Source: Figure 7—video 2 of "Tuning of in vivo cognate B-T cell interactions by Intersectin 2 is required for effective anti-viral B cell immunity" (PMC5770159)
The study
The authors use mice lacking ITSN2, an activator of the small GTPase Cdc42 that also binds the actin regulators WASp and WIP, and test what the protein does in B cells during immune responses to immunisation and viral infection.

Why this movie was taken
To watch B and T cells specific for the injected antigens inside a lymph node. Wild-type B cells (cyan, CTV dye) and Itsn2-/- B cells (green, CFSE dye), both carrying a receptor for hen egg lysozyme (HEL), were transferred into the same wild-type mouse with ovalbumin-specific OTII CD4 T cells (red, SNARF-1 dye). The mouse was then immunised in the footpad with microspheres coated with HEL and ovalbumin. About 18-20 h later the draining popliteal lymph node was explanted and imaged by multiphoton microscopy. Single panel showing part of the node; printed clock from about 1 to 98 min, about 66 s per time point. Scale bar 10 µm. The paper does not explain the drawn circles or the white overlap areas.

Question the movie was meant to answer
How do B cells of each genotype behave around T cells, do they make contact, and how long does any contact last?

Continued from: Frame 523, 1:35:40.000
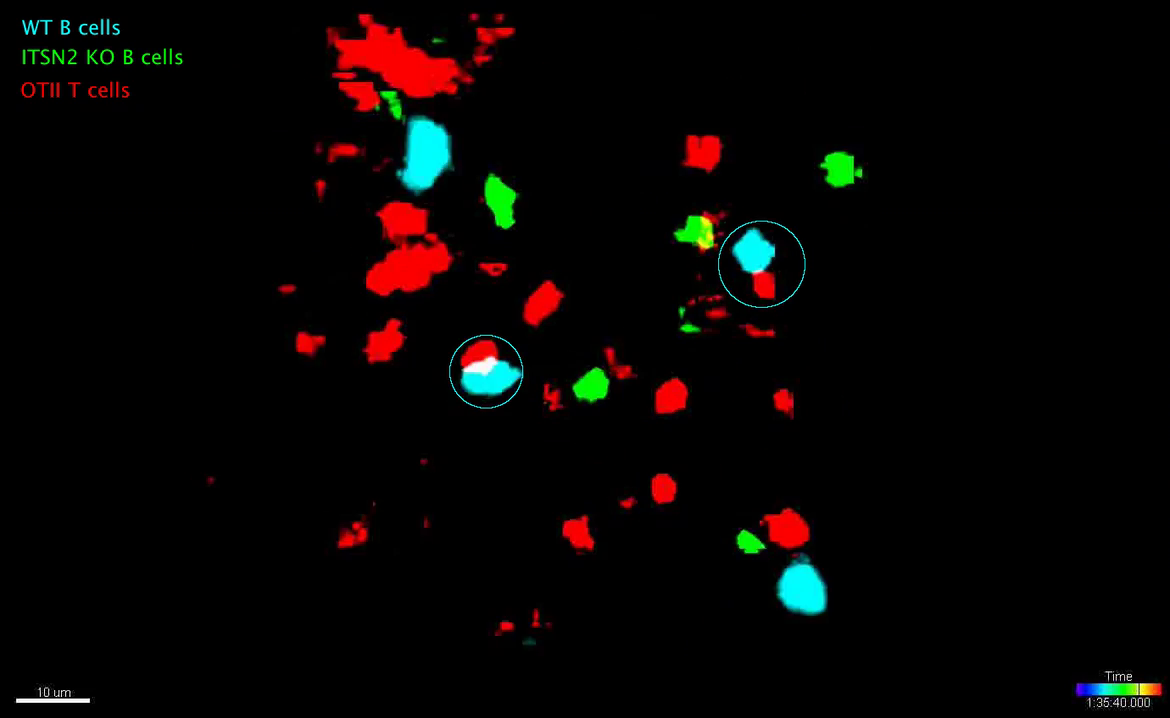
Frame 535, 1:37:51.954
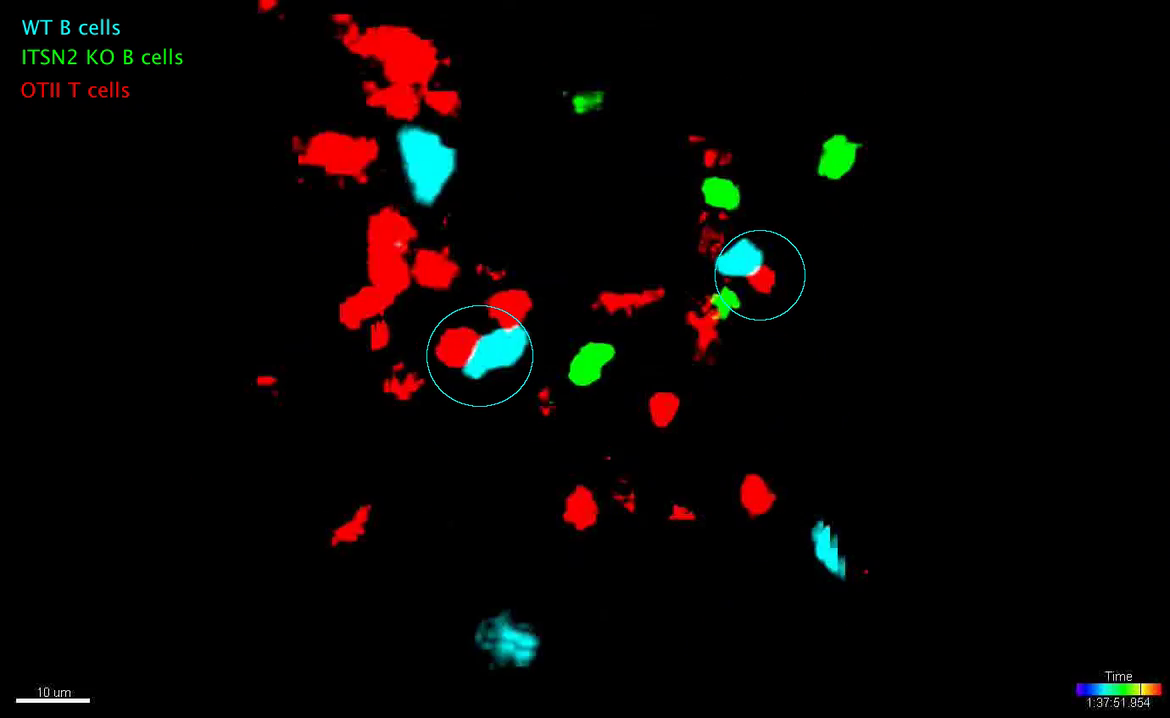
The central wild-type B cell keeps its T cell and gains a second. By 1:36:46 the first T cell has moved from above to the B cell's side, and another abuts the opposite end. A minute later the B cell is stretched between them, with thin overlap on both. Actin-driven reshaping and several adhesion sites could support two contacts, although help from either cell is not visible. The right-hand wild-type pair persists as its T cell shifts slightly around it.

The ITSN2-deficient cell beside that pair elongates, keeps a small tip overlap at 1:36:46, then rounds up and separates: contact lasted only one to two minutes. Another small knockout profile now overlaps T-cell material below, so new encounters continue.

The upper wild-type cell also gains a broad face and loses it within about a minute. Overall, knockouts find T cells repeatedly but seldom hold one beyond about ten minutes, whereas the central and right-hand wild-type cells have kept T-cell contact for tens of minutes. Other wild-type cells also come and go, so the contrast rests mainly on those two. Retention, through adhesion or antigen display, is the likely weak step, but few cells were followed, and some leave the imaged depth.

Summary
HEL-specific B cells that take up the microspheres can show ovalbumin peptide to OTII T cells. T-cell help needs a contact built by adhesion and actin remodelling, which ITSN2 could support through Cdc42 and WASp. Antigen uptake, presentation and help itself are not visible here.

At 1 min both genotypes lie among T cells, and a wild-type B cell is already paired. A knockout touches a T cell repeatedly until about 13 min, then leaves. A wild-type cell in the left/central cluster touches a T cell at every time point, with partner changes. Another wild-type cell gains a T cell at 45–46 min, and contact persists until 98 min as the T cell shifts around it. One knockout contact runs from 44 to about 54 min, loosening and briefly parting near the end. From 1:17 to 1:28 the central wild-type cell shares its T cell first with one knockout, then with another, and keeps contact. Late knockouts still migrate, protrude and attach, but mostly release within minutes.

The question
Partly answered. B cells of both genotypes approach and contact T cells. Most knockout contacts last one to five minutes; the longest reach ten to eleven (0:44–0:54, 1:12:34–1:23:34), and one of at least eight is cut by the volume edge (0:39:35–0:47:17). The right-hand wild-type pair spans about 52 minutes and the central cluster longer, if partners are the same. Wild-type cells touch T cells in about 49% of observations, against 25% when their outlines are displaced; knockouts in 25%, against about 23%. But without those two wild-type pairs the wild-type figure falls to 28%, so the apparent poorer retention without ITSN2 rests on few conjugates. Stacking in depth and cells leaving the volume also prevent a firm estimate. Speed does not explain it: both genotypes move about 2 µm per minute here, and about 4.6 during homeostatic migration in the companion movie. By contrast, B cells whose WIP cannot bind actin move more slowly (PMC6077251). The movie cannot show the mechanism.

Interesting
1. A T cell circles its wild-type partner in about four minutes (54–58 min) without evident separation. Help may pass through a moving interface instead of a fixed synapse. The movement is fairly certain; crawling versus rolling is not. Faster three-dimensional imaging with an LFA-1 or actin reporter would distinguish them.

2. Two B cells share a T cell (1:16:58–1:24:40 with a brief break, and 1:27:58 with a different knockout), and one B cell appears to touch two T cells (1:37:52). Help may be divided or contested. Shared contact is likely, competition uncertain: one knockout left a different T cell at 1:33. T-cell calcium reporters, and transfers varying the genotype ratio or antigen dose, could test it.

3. A wild-type B cell reaches a T cell through a narrow process and regains broad contact (44–48 min). One knockout's process withdraws (1:20–1:21), and another's leads to contact that ends within two minutes (1:34–1:38). ITSN2 may stabilise tethers, but this is speculative. In germinal centres, high antigen can sustain short T–B contacts while lasting ones need B-cell ICAMs (PMC6099157), so adhesion and presentation must be separated. Membrane-labelled B cells, antigen-independent peptide loading and rescue with Cdc42-activating or inactive ITSN2 could do so.

